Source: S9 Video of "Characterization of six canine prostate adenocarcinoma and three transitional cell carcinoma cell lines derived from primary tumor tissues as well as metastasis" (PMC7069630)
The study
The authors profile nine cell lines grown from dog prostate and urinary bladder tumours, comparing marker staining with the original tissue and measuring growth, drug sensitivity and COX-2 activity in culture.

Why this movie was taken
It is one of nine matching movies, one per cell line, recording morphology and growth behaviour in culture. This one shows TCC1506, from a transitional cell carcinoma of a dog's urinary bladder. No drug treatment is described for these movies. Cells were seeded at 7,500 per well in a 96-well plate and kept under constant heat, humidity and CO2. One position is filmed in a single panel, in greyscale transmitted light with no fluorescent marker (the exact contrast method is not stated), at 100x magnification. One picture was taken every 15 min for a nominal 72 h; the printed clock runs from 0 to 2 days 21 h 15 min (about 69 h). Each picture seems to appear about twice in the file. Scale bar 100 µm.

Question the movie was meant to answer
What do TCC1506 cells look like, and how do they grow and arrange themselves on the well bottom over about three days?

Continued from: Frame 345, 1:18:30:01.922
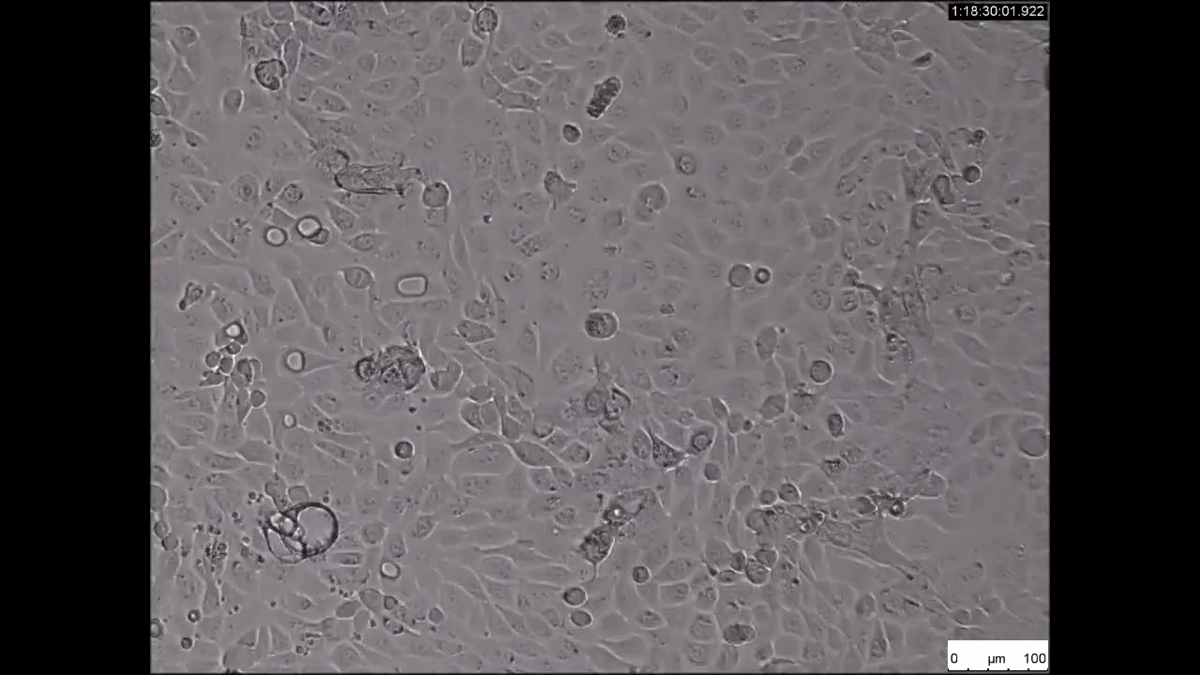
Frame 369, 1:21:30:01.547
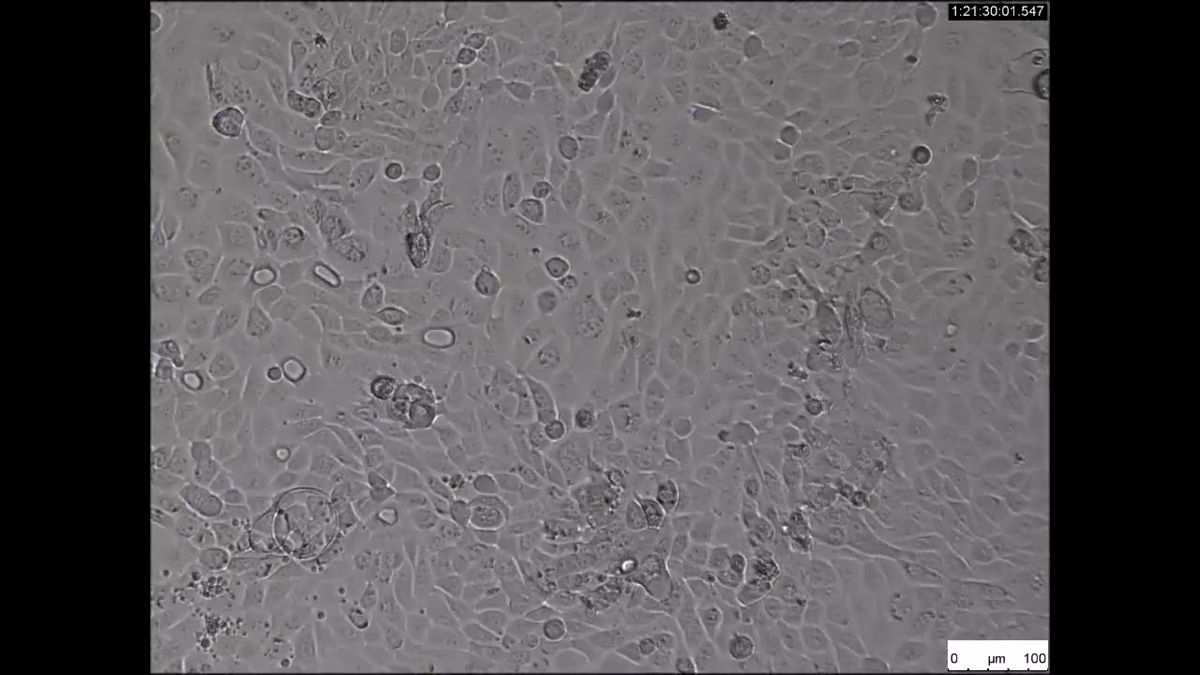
TCC1506 cells still round up, divide and respread in the crowded layer, while the vacuolated cell thins and other cells probably die. The vacuolated cell's small compartments enlarge from about 43 h. By 45.5 h it shows two broad, overlapping, faint outlines with cell detail visible through them, as if it had flattened or partly lost its fluid. Two large outlines weaken my earlier suggestion that one vacuole had collapsed, and favour rotation and overlap.

Right of centre, a cell round since 42 h beside a small long-lived round body splits at 43.75 h, and neighbours just below it round and form touching pairs by 44 h, a small cluster of nearly synchronous divisions. Round groups at left and near the top flatten within one to two hours.

Below the vacuolated cell a second granular mass gathers by 44.25 h, and in the lower-right cluster one cell turns dark and knobbly from about 44.5 h, both suggesting apoptotic blebbing or fragmentation.

Contractility also reshapes contacts: a star-shaped cell below centre shortens its bridge to a neighbour until they abut by 45.5 h. The central chain spreads, whereas the oval group recompacts into distinct lobes.

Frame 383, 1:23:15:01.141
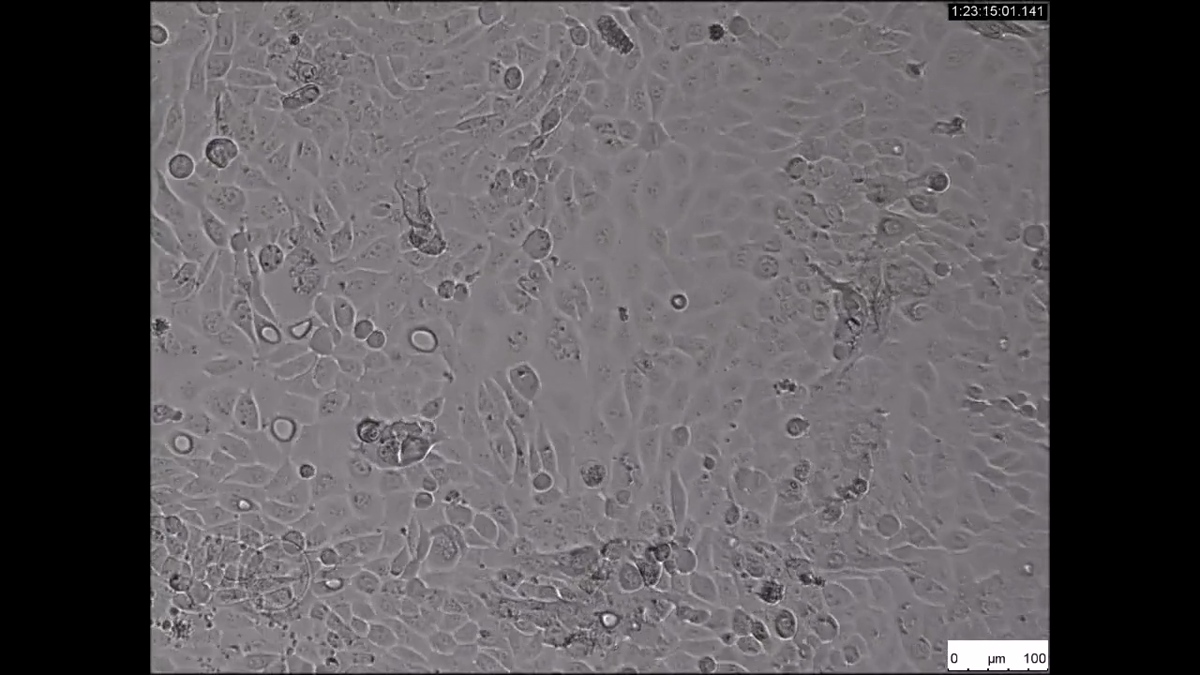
TCC1506 cells divide in a tight burst within the crowded layer, evidence that confluence has not arrested the cycle. Just above the middle, about three or four rounded cells become a cluster of roughly eight small round bodies by 46.25 h, then mostly flatten by 47.25 h. That rise in number supports division more than contraction alone, probably a chance or lineage-related cluster of mitoses. Above the oval group, a tapered cell has apparently become a touching pair by 47 h.

Beside the oval group, flat cells lengthen into parallel spindles, as crowding and actomyosin traction might produce. The oval group itself opens a bright cleft by 46.25 h and keeps it, probably a gap where its lobes pull apart.

Smaller clear, sharply outlined compartments above it switch between elongated and rounded shapes, suggesting soft vacuoles squeezed by neighbours, though trapped fluid is possible. The vacuolated cell fades further, with one rounded outline dominating. The knobbly dark cell at lower right does not respread, which still fits apoptosis.

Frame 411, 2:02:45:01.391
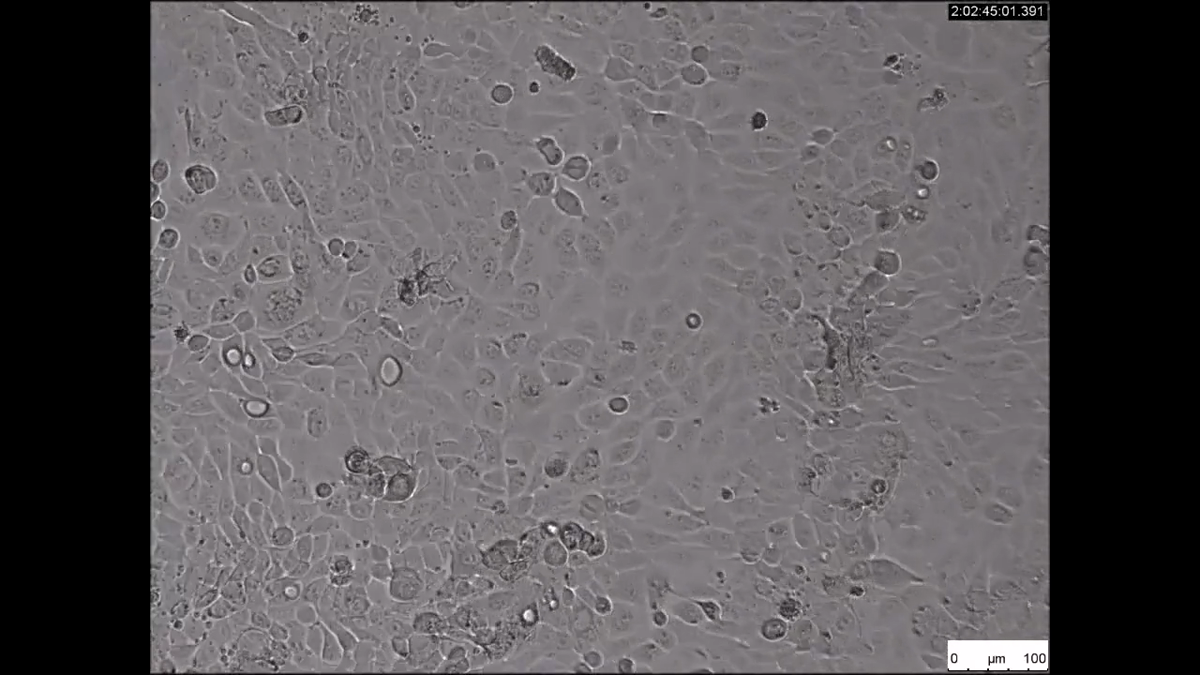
TCC1506 cells still round, divide and respread at high density, while the long-lived vacuolated cell loses its swollen shape in steps. Its broad outline, about 70 µm across at 47.75 h, gives way by 48.25 h to a crumpled, granular patch beside a smaller thin-rimmed outline, and that remnant is lost in turn by about 49.25 h. Stepwise loss suggests that its fluid-filled compartments emptied or ruptured one after another, with or without death of the cell. The smaller clear compartment above the oval group persists and keeps turning.

Beside the oval group, an angular cell rounds by 47.5 h and is a touching pair by 47.75 h. A larger diamond-shaped cell then draws in its processes, rounds by 49 h, looks notched at 49.5 h, and respreads by 50.75 h; contraction or division could explain this. Near the upper centre, four cells round up by 50.75 h, one pinched like a cell in cytokinesis and another crossed by a bar like a metaphase plate.

The dense lower-central cluster shortens into a row of bulging cells, probably under actomyosin tension. The oval group's bright cleft narrows late as its lobes rearrange. The knobbly dark cell still does not respread.

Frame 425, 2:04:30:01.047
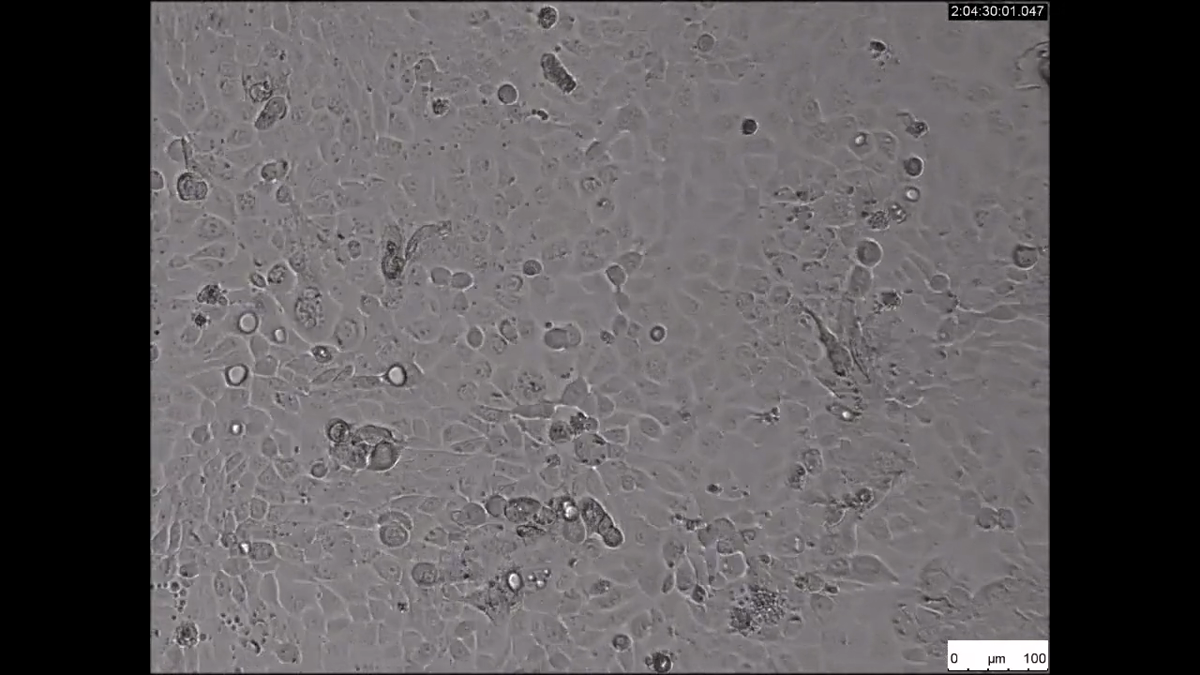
TCC1506 cells are losing members to probable apoptosis while others keep rounding and dividing, so turnover now accompanies growth. In the lower-right cluster, the knobbly granular cell followed earlier loosens into a halo of tiny bodies, and its smooth, oval neighbour turns wholly granular between 51.75 and 52 h. By 52.25 h the two form one broad patch. That fits membrane blebs separating into apoptotic bodies and strengthens the earlier reading of death. New grape-like cells, one at far left by 51.25 h and one right of the oval group by 51.75 h, are probably dying too, although reversible blebbing is possible.

The four rounded cells near the upper centre become about seven smaller bodies by 51 h and flatten by 51.25 h, a burst of nearly synchronous divisions. Below the short dark clump left by the upper cord, a chain of cells rounds by 51.5 h, and a touching pair there by 52 h suggests division. The clump itself draws in to an oval with one arm, probably by actomyosin contraction.

The clear compartment above the oval group becomes smaller and rounder by 52.25 h, suggesting fluid loss or rotation.

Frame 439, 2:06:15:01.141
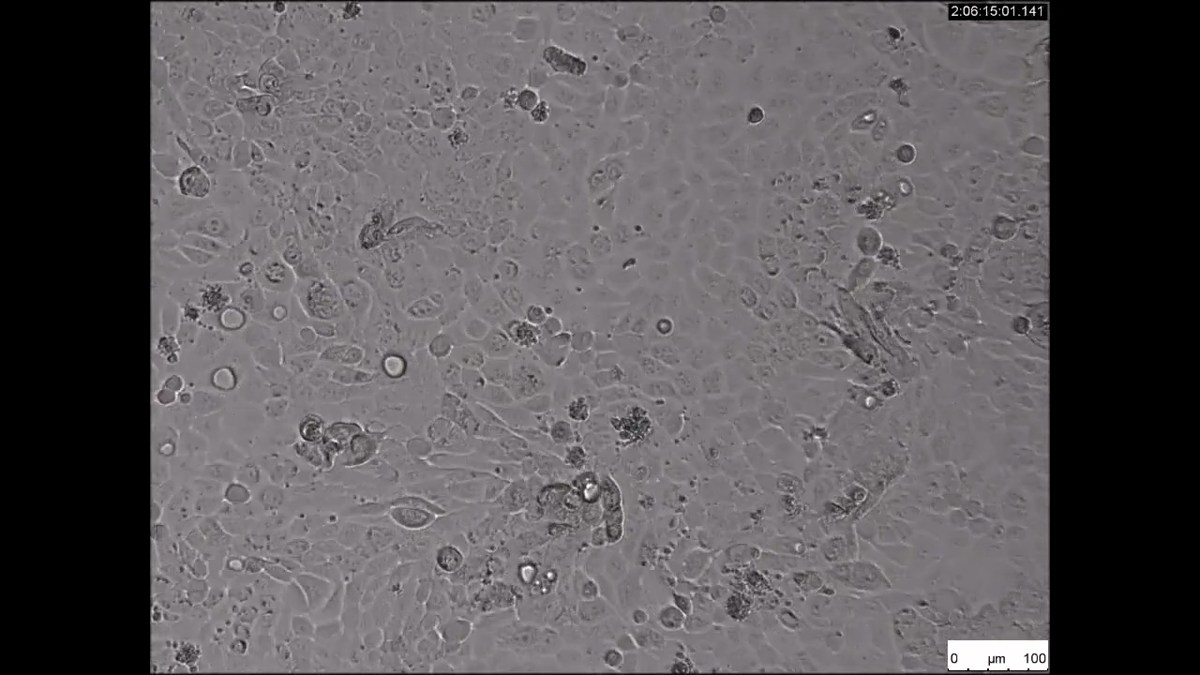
TCC1506 cells are dying in several places while their neighbours keep the layer closed, so loss is becoming a visible part of turnover. The clearest case is a large round cell above the dense lower-central cluster: it is smooth at 52.5 h, knobbly at its edge by 53.25 h and a grape-like mass by 53.5 h. Smaller cells touching it turn granular within the same hour. By 54 h the large mass has shifted away from its neighbours, suggesting weakened adhesion. This fits apoptotic blebbing, in which caspase cleavage of ROCK1 drives actomyosin contraction [PMC11139034], though caspases are not visible here. Another cell, farther above, is granular by 53.75 h and shedding small bodies by 54.25 h. The far-left grape-like cell has still not respread, which makes reversible blebbing less likely.

Living cells still respread: a touching round pair near the short upper clump flattens by 53 h, and a rounded cell below the oval group stretches into a lens with long tips, suggesting traction. A clear-vacuolated cell retracts its tail by 54 h but keeps its vacuole, while the lower-central cluster becomes more compact.

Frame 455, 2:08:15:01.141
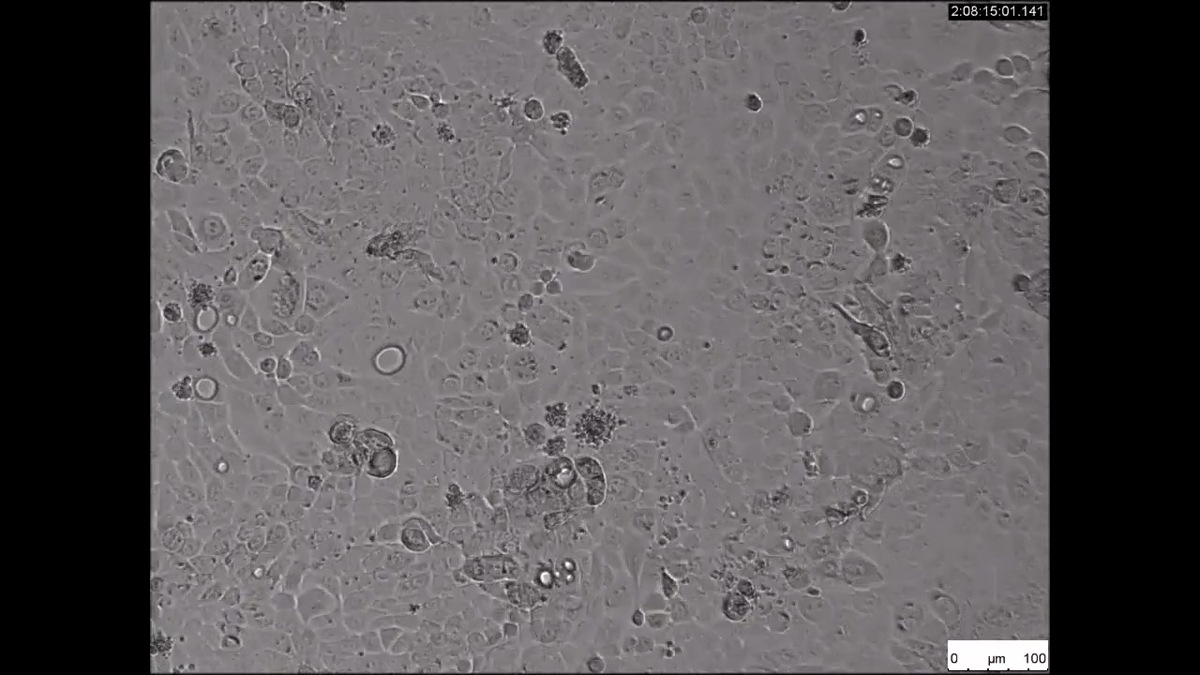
TCC1506 cells combine vacuole swelling, continuing cell loss and quick recovery of shape within the crowded layer. The clear compartment above the oval group enlarges in both axes, its clear interior widening from about 19 to 26 µm, most of it within the first hour. Fluid entry, perhaps following ion transport or fusion of smaller vacuoles, would explain this; its earlier shrinkage was therefore not lasting fluid loss.

Cell loss continues: the large grape-like mass above the lower-central cluster loosens into a halo of small bodies, fitting late apoptotic fragmentation. Granular masses newly appear left of that cluster by 55 h and beside the ridged clump near the top by the end of the interval, though either could be drifting debris.

Between the oval and lower-central groups, the parallel spindles give way to polygonal cells and the lens-shaped cell shortens, probably as traction relaxes. The oval group retracts its spikes and becomes smooth-lobed. Three or four small round bodies near the centre by 56.25 h suggest recent division, but contraction is possible.

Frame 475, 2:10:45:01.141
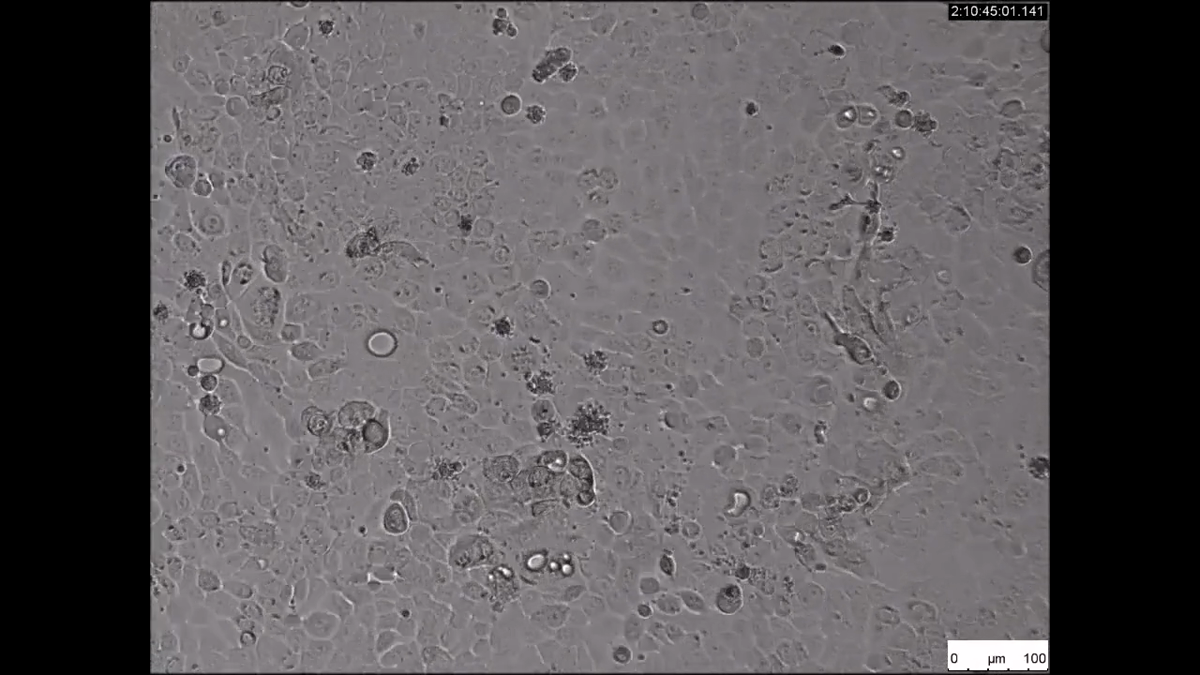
TCC1506 cells keep shedding dying members, while the swelling compartment above the oval group has stopped growing. It turns oval by 57.5 h and ends rounder and slightly smaller, so the earlier fluid entry was not sustained; changing pressure from neighbours or partial fluid loss could explain this.

Above the lower-central cluster the largest grape-like heap stays roughly in place, but the smaller masses around it merge, separate and move tens of micrometres from it by 58.75 h, fitting detached apoptotic remains better than crawling cells. Two dark bodies, one right of the ridged clump near the top and one at upper right, are granular or knobbly by 57.25 h and stay so, so they are probably dying too.

Living cells still change shape. The small round bodies near the centre mostly flatten by 57 h, compatible with daughters respreading. In the oval group, one lobe bulges out by 57.75 h. Below it, a round cell is cupped by a crescent-shaped neighbour; the neighbour withdraws its tail but keeps its hold, so engulfment is neither shown nor excluded.

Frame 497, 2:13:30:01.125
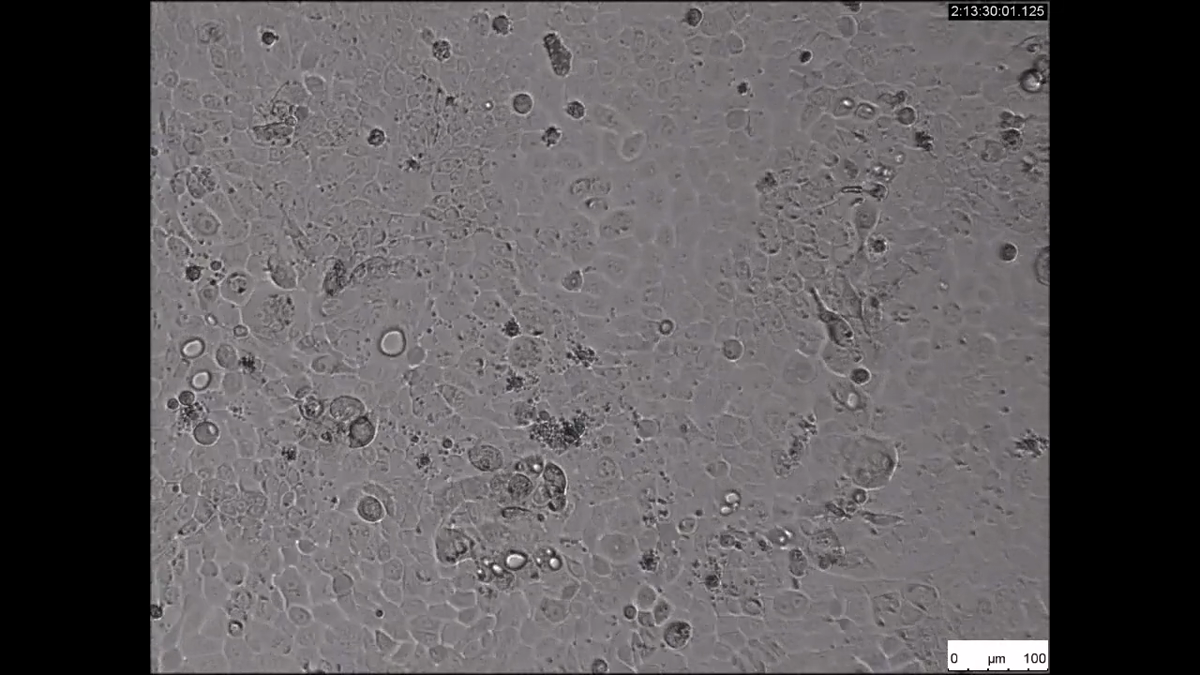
TCC1506 cells keep dying within a layer that stays closed, so debris accumulates while living neighbours hold their polygonal contacts. The grape-like mass above the lower-central cluster widens into a flat heap by 60 h and scatters small bodies around it, fitting late apoptotic breakdown, perhaps joined by the small round cell beside it. Farther right, a compact dark cell turns knobbly by about 61 h, another probable death. The ridged clump near the top swings from nearly horizontal to upright between 59.5 and 60 h, suggesting weak anchorage.

Vacuoles are also reshaped. A crescent-shaped clear compartment at lower right becomes two rounded ones by 59.75 h; fission or rotation could explain this. The large one above the oval group turns oval, tilts, then rounds again without net growth, favouring deformation by neighbours over sustained fluid loss.

Right of the lower-right cluster, a broad cell gains a sharp curved margin by 59.75 h and rounds further, probably by contraction.

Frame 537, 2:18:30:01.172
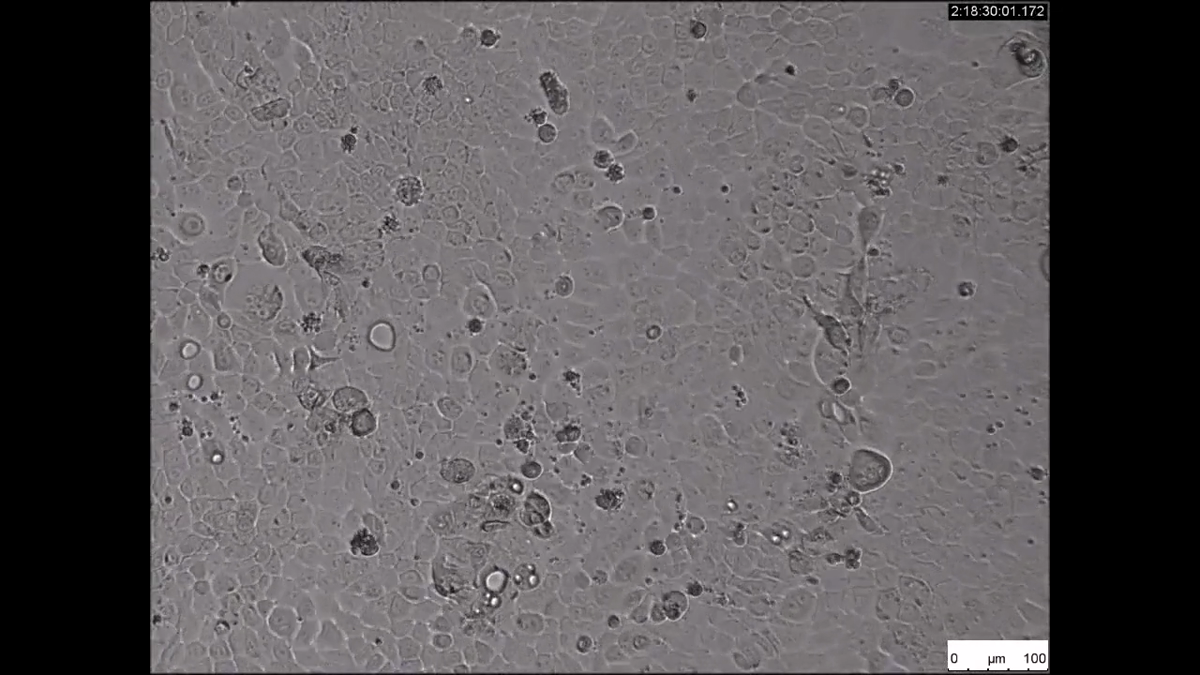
TCC1506 cells continue to die singly while neighbours keep a closed polygonal layer. The clearest new death is the round cell cupped by a neighbour below the oval group: still smooth at 64 h, it is a grape-like mass 15 min later, then a smaller, darker heap by 66.5 h. This abrupt change fits apoptotic blebbing and fragmentation. A pale neighbour still borders the remains, so death inside another cell is possible, but not shown.

The older heap above the lower-central cluster breaks into separate clumps and small bodies by 65.5 h, probably as apoptotic remains loosen and drift. Another granular mass is evident at upper left by 66.5 h.

The broad cell right of the lower-right cluster contracts over hours into a smooth, sharply bounded dome, too slowly for ordinary mitotic rounding; actomyosin tension with partial detachment is likelier. The large clear vacuole above the oval group persists without clear net growth.

